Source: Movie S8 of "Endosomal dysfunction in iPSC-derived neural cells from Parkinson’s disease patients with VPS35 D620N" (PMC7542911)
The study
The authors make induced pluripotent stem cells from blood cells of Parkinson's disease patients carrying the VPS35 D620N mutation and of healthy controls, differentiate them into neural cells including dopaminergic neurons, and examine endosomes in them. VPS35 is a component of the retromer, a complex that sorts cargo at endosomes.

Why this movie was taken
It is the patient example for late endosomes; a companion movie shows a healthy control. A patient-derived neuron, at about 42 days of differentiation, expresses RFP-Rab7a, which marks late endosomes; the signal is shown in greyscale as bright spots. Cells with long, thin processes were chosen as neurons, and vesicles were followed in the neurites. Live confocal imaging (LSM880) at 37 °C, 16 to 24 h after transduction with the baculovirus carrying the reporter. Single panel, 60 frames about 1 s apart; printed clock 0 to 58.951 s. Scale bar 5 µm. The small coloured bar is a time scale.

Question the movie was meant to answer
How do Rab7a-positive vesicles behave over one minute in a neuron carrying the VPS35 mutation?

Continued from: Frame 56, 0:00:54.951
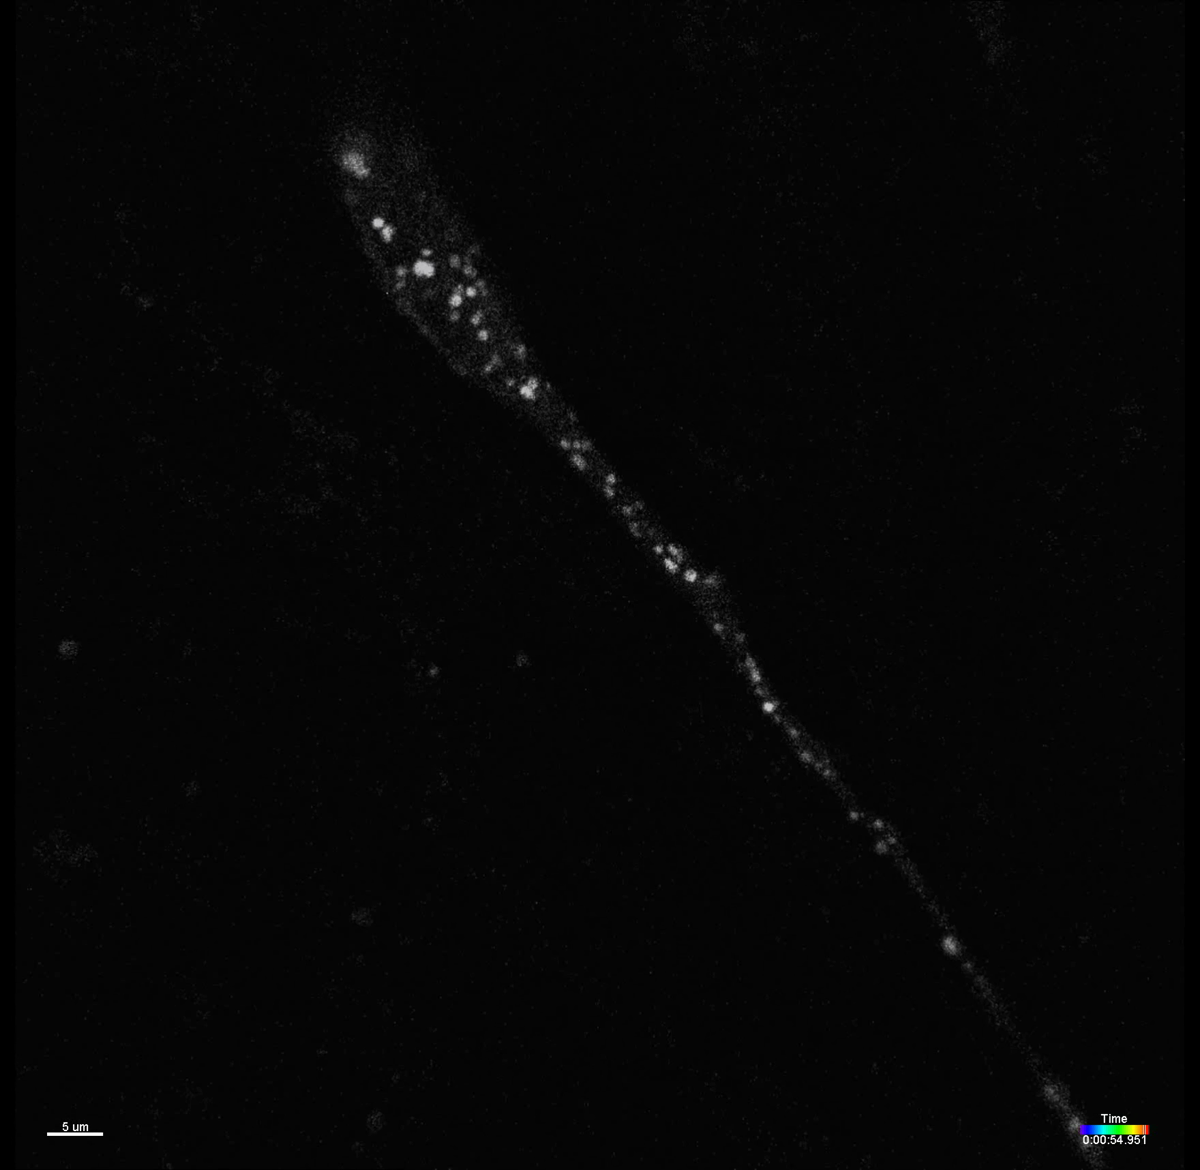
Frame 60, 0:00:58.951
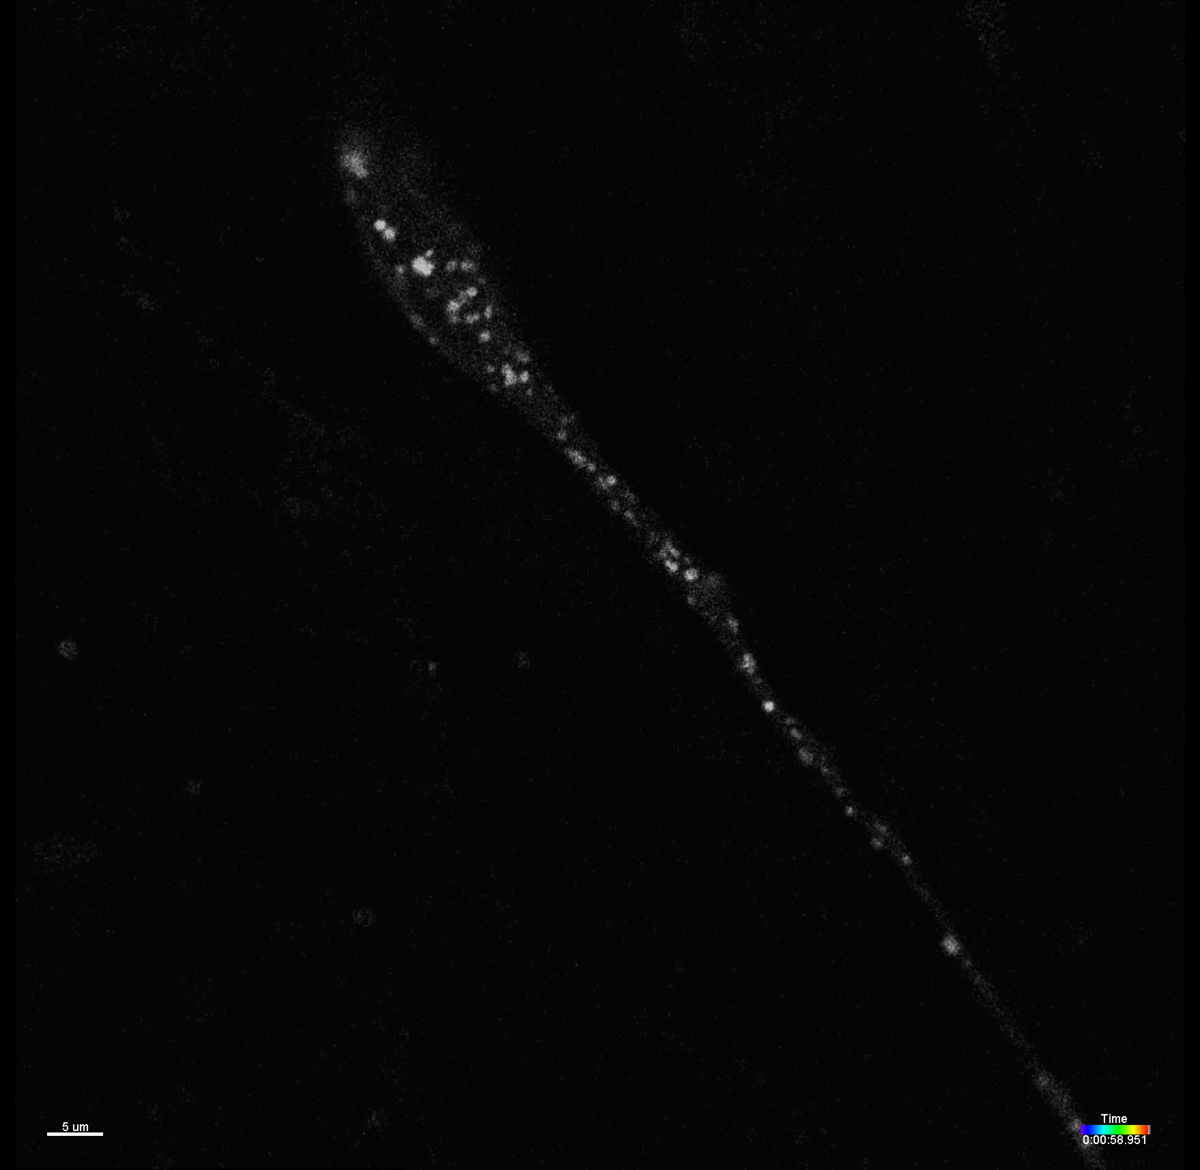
The neuron now largely halts the bright endosome it had just carried inward. It stays within about half a micrometre of its new site for all four seconds, so release was followed by re-anchoring or renewed motor balance rather than a sustained run to the soma.

Just beyond the narrowing, the endosome that had run outward from the cluster now comes back over 3 µm, fastest in the last second, and ends within 2 µm of the cluster's stationary bright member. Its nearly continuous track shows one late endosome reversing, probably by shifting from kinesin to dynein. At the neurite base, a group stretches, moves nearly 2 µm inward and compacts, while the next group outward first packs together and then strings out. In the soma, the small endosome that had pulled away stays separate, but the other neighbour touches the largest compartment again.

Over this minute, late endosomes remain mobile in both directions, with long runs, pauses, reversals and reversible contacts, around a steadfast distal resident. Whether D620N alters speed, pausing or clustering needs comparison with many control neurons.

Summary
Late endosomes carry Rab7a, which in other work recruits dynein through RILP and kinesin through FYCO1 (PMC10035078). Opposing motors could therefore share one organelle. In this neuron, small endosomes ran both ways along the neurite, often at 0.5–1 µm/s, with pauses and reversals. One left the cluster at the narrowing, ran outward until about 8 s, then apparently turned back to it by about 15 s. A bright one moved about 25 µm somaward in 40 s, from the outer clump past the nearer resident to that cluster, probably by dynein if microtubules are plus-end-out. From 20 to 32 s, a dim one apparently ran more than 20 µm outward past the distal resident at about 1.7 µm/s. Neighbours moved in opposite directions, so bulk flow does not explain the traffic.

Other endosomes held position. The distal resident stayed in place all minute. The nearer one swung about 1 µm each way from about 28 s, travelled inward nearly 3 µm at 50–55 s, then stopped. A group persisted at the narrowing while endosomes joined and left it. Close contacts often came apart again, and one lobe of the large soma compartment separated at about 33–35 s. By the end, the initially sparse stretch held several endosomes and the outer cluster had thinned.

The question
In this VPS35-mutant neuron, Rab7a vesicles move in both directions, many in short steps and a few in runs of 20 µm or more, amid stationary and clustered ones. Two frames, 0 and 58.951 s, show the distal resident fixed and the nearer one displaced. The 16.952 and 30.952 s frames show the outer cluster compact, then dispersed. Active transport therefore persists here.

The movie answers the question only partly. It describes behaviour in one neuron but cannot show whether D620N changes speed, pausing, clustering or size, without matched controls and many tracks. One-second sampling, overlap, bleaching, Rab7a overexpression and unknown microtubule polarity also limit the interpretation.

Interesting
1. Endosomes repeatedly gather where the process narrows or bends, while individual members come and go. These sites could hold tethers, organelle contacts or disrupted microtubules, or simply cause crowding. The gathering is clear; its cause is uncertain. Imaging endosomes with microtubules, ER and mitochondria would test this.

2. A bright resident swings around one place as others pass it, departs inward, then stops, while the distal one never leaves. This could reflect reversible anchoring or balanced motors. The swings and release are clear; the mechanism is a guess. Faster tracking during acute dynein or kinesin inhibition, or actin disruption, could distinguish these.

3. The lobed soma compartment separates into parts, and later one small neighbour leaves the remaining compartment while another makes and breaks contact with it. Docked endosomes might thus be counted as enlarged ones, or exchange cargo by brief fusion. Separation is fairly certain; docking rather than fission is moderately likely. Super-resolution or correlative electron microscopy, with a photoactivatable luminal cargo, could test this.

